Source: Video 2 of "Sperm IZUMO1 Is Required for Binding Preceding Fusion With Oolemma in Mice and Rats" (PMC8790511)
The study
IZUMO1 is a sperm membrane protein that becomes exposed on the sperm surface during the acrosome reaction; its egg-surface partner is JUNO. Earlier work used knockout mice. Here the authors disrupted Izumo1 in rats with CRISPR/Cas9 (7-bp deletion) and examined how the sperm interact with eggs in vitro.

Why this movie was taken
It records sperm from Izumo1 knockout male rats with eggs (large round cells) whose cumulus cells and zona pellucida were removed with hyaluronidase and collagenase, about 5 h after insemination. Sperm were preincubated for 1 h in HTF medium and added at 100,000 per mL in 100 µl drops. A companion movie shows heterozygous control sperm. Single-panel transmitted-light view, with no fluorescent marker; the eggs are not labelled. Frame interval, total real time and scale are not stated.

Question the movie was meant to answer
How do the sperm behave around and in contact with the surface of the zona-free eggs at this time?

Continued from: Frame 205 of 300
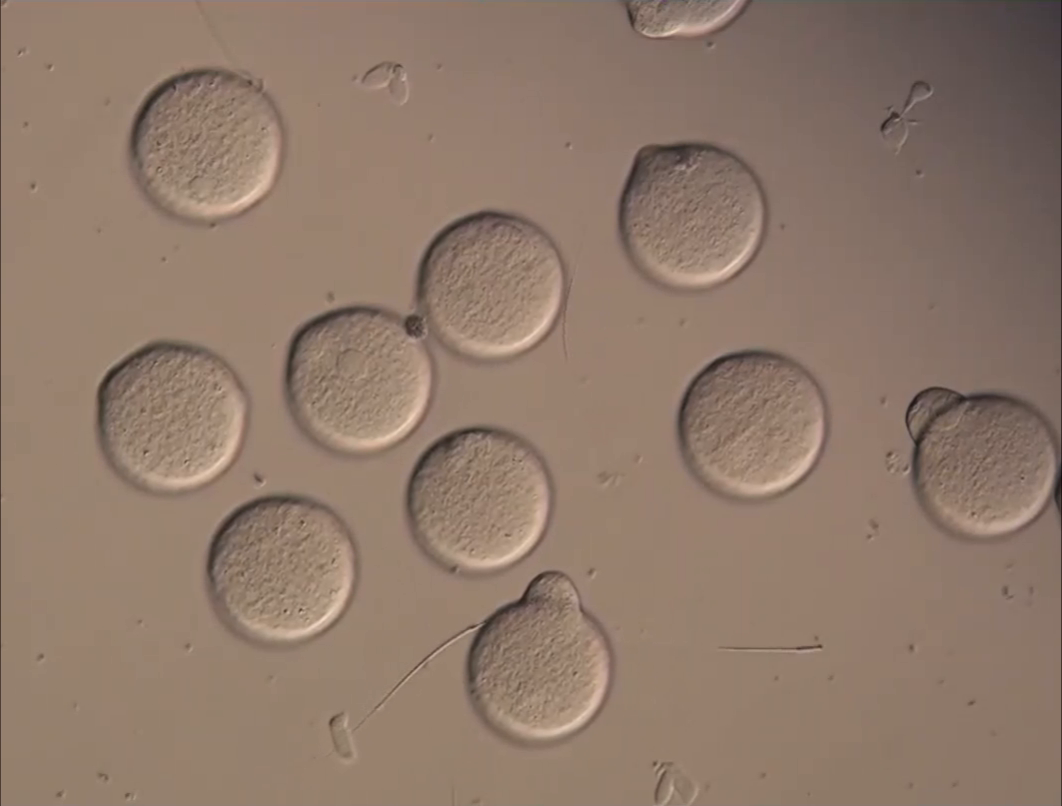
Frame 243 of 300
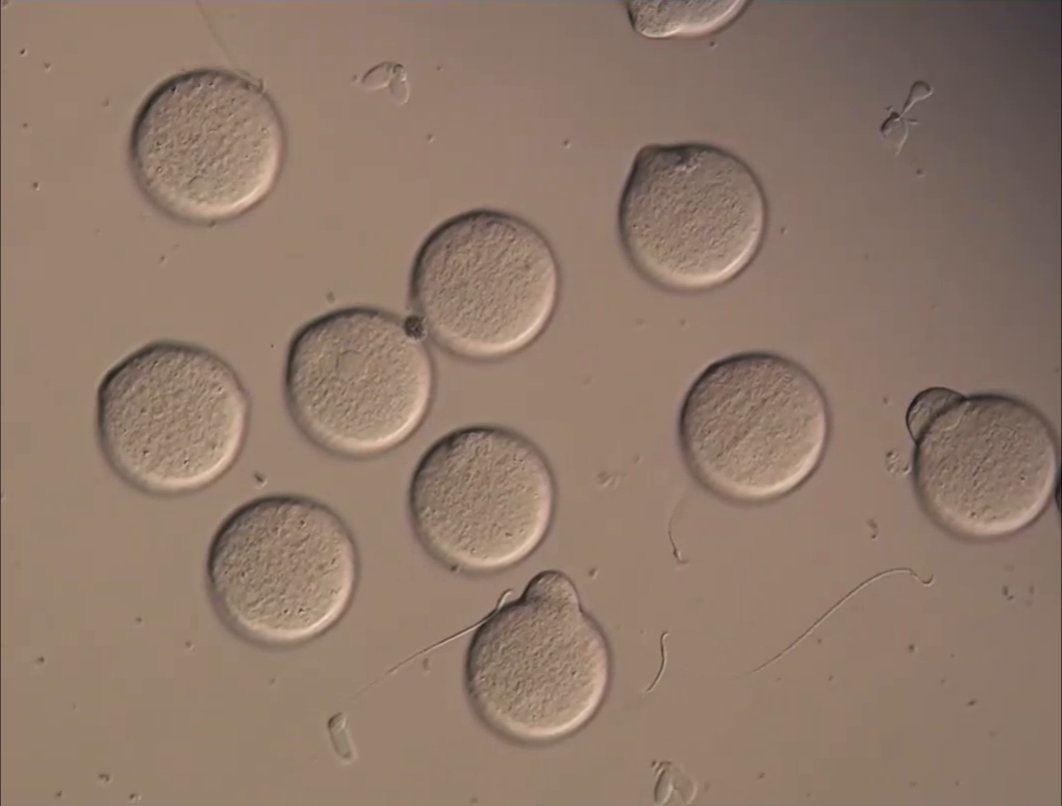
The gap sperm, the best candidate for stable adhesion, now slides along the lobed egg. Its front advances from the outer margin into the notch beside the lobe, then bends out past the egg surface, while its trailing end no longer reaches the object it had crossed, partly because it fades out of focus. This weakens my earlier idea of a head pivoting on one attachment; its slow progress fits continued thrust along a curved, weakly adhesive surface. A head bent free of the egg is also hard to reconcile with fusion.

The second sperm keeps swimming away through open medium, still bending strongly at the front. The tail beside the upper cluster egg disappears early, so it was only brushing past. From about frame 210, part of another sperm turns beside the lobed egg, probably swimming obliquely through the focal plane. From about frame 226, a further sperm appears below the middle-right egg, its head pointing away and its tail reaching back toward the margin. Either may be a sperm seen earlier, returning to focus. No entry is visible.

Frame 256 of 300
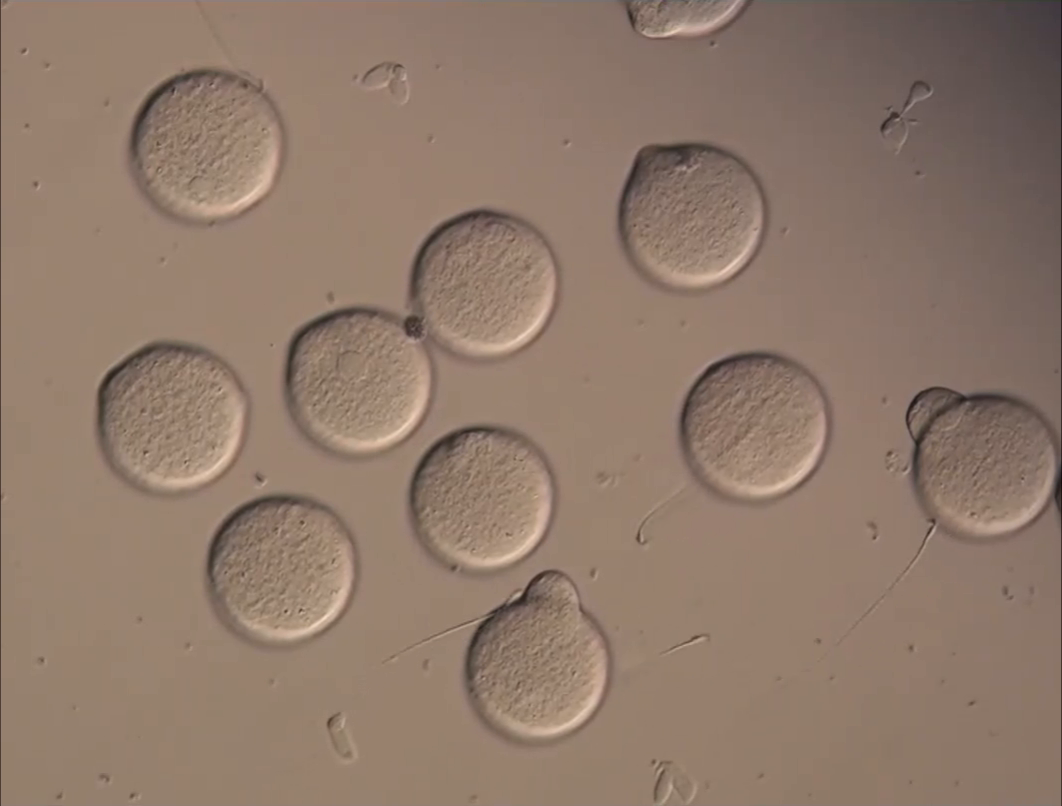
A knockout sperm has swum from one egg to another. The second sperm, which earlier passed over or under the lobed egg, beats across open medium, its hooked front swinging widely with each bend, until its head meets the lower margin of the far-right egg. There the front bends along the egg's edge, then points into it as the tail straightens. The head still changes angle with the beat, so this is early contact, probably thrust-driven, with no sign yet of adhesion.

The gap sperm stays in the notch beside the lobe, its front alternately arching outward and lying back against the egg. Its sliding has largely stalled, so the notch may be trapping it mechanically, though weak adhesion remains possible.

Below the middle-right egg, another sperm swings its free head while its tail fades toward that egg. The sperm beside the lobed egg turns repeatedly, its partial outline suggesting that it swims obliquely through the focal plane. Neither head is held by an egg, and none visibly enters.

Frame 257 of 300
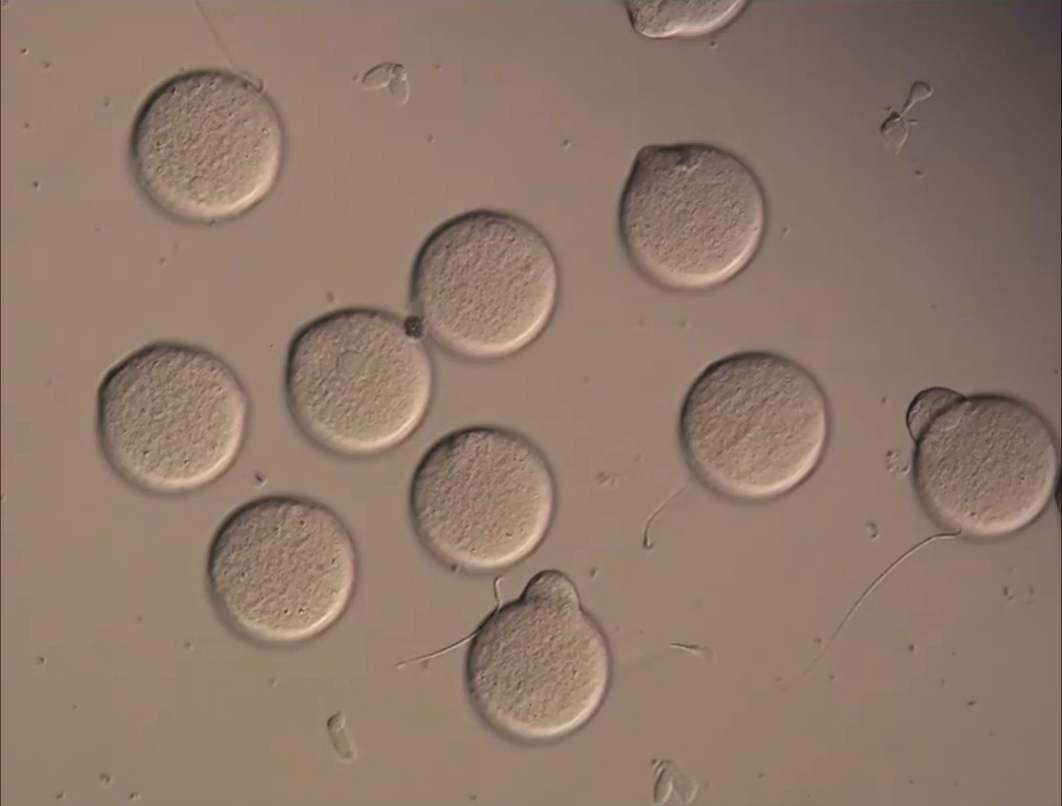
The knockout sperm change posture strongly from one frame to the next, and none of the beating heads is held fixed by an egg. The beat is barely resolved at this frame spacing, so these two frames are samples of it rather than a followed stroke. The gap sperm shows the freedom best: its front swings from lying against the lobed egg's notch to projecting sharply outward toward the neighbouring egg, while its more rearward flagellum still crosses the egg's margin. What remains against the egg is therefore probably tail, not head. In mouse sperm, the equatorial segment of the head is what fuses with the egg membrane (PMC4660202), so this contact is unlikely to be productive; the egg's curved surface may simply be bracing the flagellum.

At the far-right egg, the second sperm's head turns from pointing into the margin to lying along its underside as the flagellum bows. The head slides or pivots with the beat, which fits weak or purely thrust-driven contact, though mouse sperm that adhere by the tip of the head can also pivot (PMC4990900), so a loose tether is not excluded. The two other sperm merely swing their free heads, and no entry is visible.

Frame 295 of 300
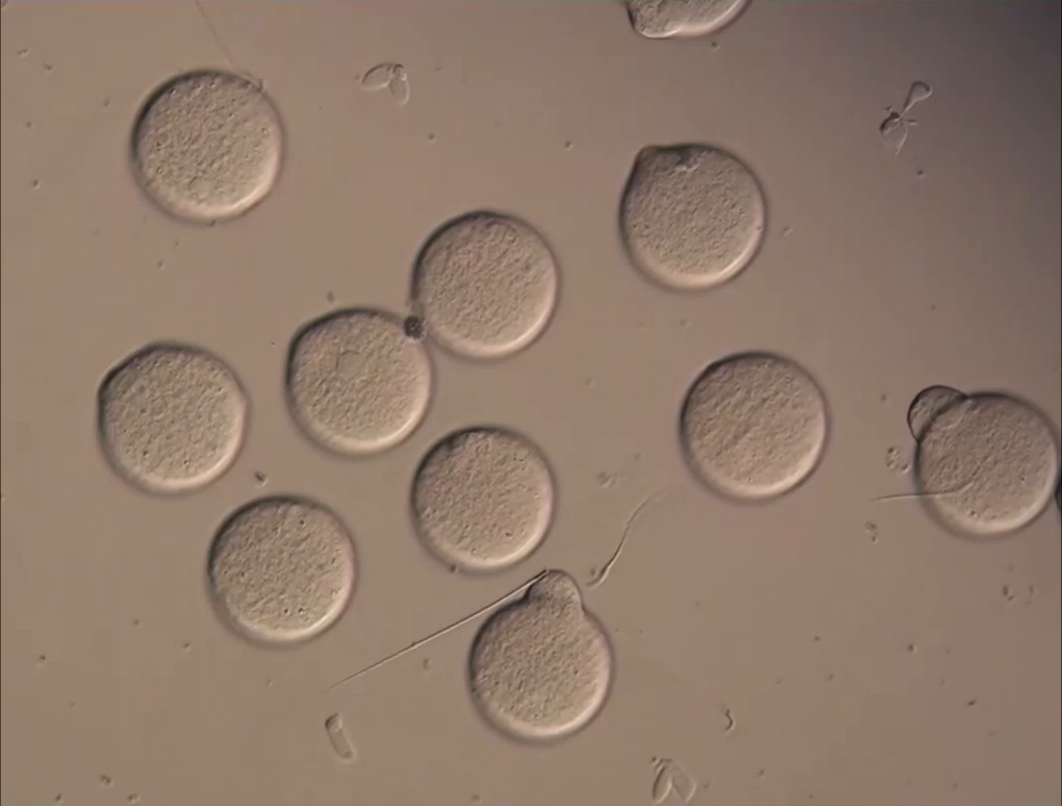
The knockout sperm still travel over and away from the eggs rather than settling on them. The gap sperm's front swings between jutting outward and lying in the notch, then slides up over the lobe until it lies almost straight along its upper edge. The notch was therefore not a lasting trap, and no fixed head attachment is holding it. More of its rear tail is back in focus, so part of its earlier shortening was optical, but head and tail have both moved on toward the lobe.

At the far-right egg, the second sperm's head and front tail move from the lower margin to well over the egg, while the rear swings round to the side. This sperm crossed the lobed egg the same way and emerged free, so it is probably gliding above or below the cell. It is still beating; in mouse, the flagellum stops about a minute before the membranes fuse (PMC4990900), so nothing suggests that fusion is under way.

The sperm below the middle-right egg swims off toward the lobe without touching it, and the other moves away from the lobed egg, mostly out of focus.

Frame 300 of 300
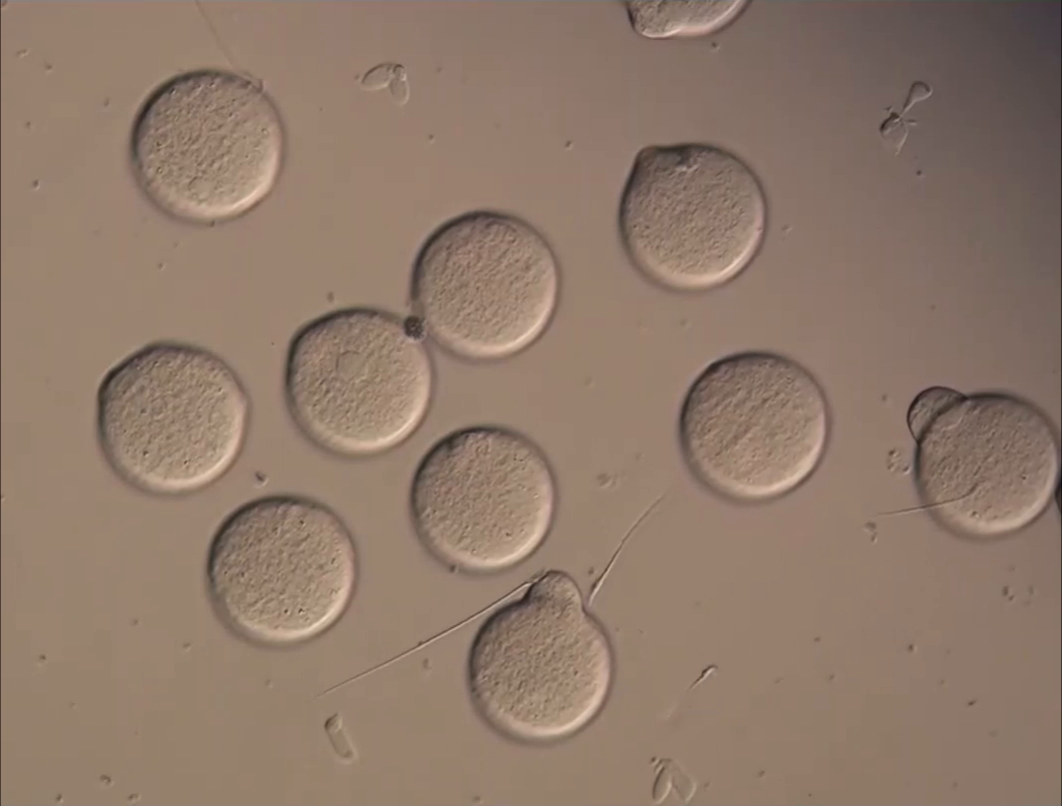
The knockout sperm are still meeting eggs as the movie ends, so they can reach the egg membrane but do not visibly progress to entry. The sperm from below the middle-right egg straightens and advances until its head reaches, or nearly reaches, the margin beside the lobe, too late to show whether it would stay. The gap sperm still lies along the lobe's other side with little net movement.

At the far-right egg, the second sperm's rear tail swings up and down while its front remains over roughly the same area. A loose tether is possible, but so is swimming against the egg's upper or lower surface, and the continuing beat gives no sign of fusion. Another sperm turns in open medium, head free.

Overall, most contacts slide or break, consistent with adhesion too weak to resist flagellar thrust. The sperm at the upper-left egg's top has stayed in place with no visible beat throughout, so it is probably immotile and does not test that resistance. The heterozygous companion movie shows the opposite picture, with many heads staying at each egg's surface while the tails beat, which supports blaming the weakness on IZUMO1 loss.

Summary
In normal fertilization, acrosome-reacted sperm expose IZUMO1, which binds egg JUNO and holds the membranes together for fusion. Here, Izumo1-knockout rat sperm meet bare egg membranes about 5 h after insemination; real time within the movie is unknown, so I give frames. The sperm still beat and reach eggs, but most do not stay put. One leaves the upper-left egg, visits a cluster egg by frame 60, reaches the lower-left egg by about 92 and has passed it by 129. A second crosses over or under the lobed egg, its head already showing beyond the far margin near frame 90, swims clear by 167, and reaches the far-right egg by 256. It lies over that egg, still beating, at 300. A third, the gap sperm, meets the lobed egg around frame 43 and lingers, but slides along the margin (205–243), swings its front clear (257) and shifts onto the lobe (295). The eggs stay intact, and no sperm visibly enters one.

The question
Largely answered for adhesion. Most knockout sperm touch, slide along, cross or leave zona-free eggs while still beating. Frames 43–60, 116–167 and 243–257 show this best. In the heterozygous companion movie, every egg carries many sperm whose heads stay at its surface while their tails beat. The contrast supports loss of IZUMO1-dependent adhesion, in line with other rat work in which sperm remained on 81% of washed eggs for controls but 0.3% for Izumo1 knockouts (PMC13482280). Weak adhesion is not ruled out everywhere: the gap sperm lingers for over 200 frames, and the second sperm stays over the far-right egg at the end. One sperm at the top of the upper-left egg never visibly beats, so it is probably immotile. Fusion is less well tested. Transmitted light cannot separate overlap from contact, or report membrane fusion or acrosome status. In mouse, about three minutes pass from contact to fusion (PMC4990900), and the coarse sampling of the beat suggests, as a guess, that this movie is shorter than that.

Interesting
First, a smooth round outline lies within the middle-left cluster egg, clear by frames 30–300, and a fainter one in the upper-left egg. Spontaneous activation is common in rat eggs but usually ends in a new metaphase arrest without pronuclei (PMC3288063, PMC7982476), so a vacuole is at least as likely as a pronucleus; rare fertilization or fuller activation is possible. Confidence is low. DNA staining and sperm-free control eggs would test this.

Second, the lobed egg and its lower-left neighbour move apart by nearly 30% of an egg diameter in frames 1–61. They stop about when the second sperm's tail no longer reaches the neighbour, and the lower-left egg moves again only as the roaming sperm passes (97–116). Flagellar thrust probably moves eggs, so thrust may also break weak adhesion. Confidence is moderate to good. Measuring detachment force with a micropipette would help.

Third, contact times differ greatly between sperm. The lingering ones could have IZUMO1-independent adhesion, a different acrosome status, or simply a geometry in which thrust presses them onto the egg. Confidence is low. Faster imaging through depth with a live acrosome marker, plus gentle washing, could separate these.

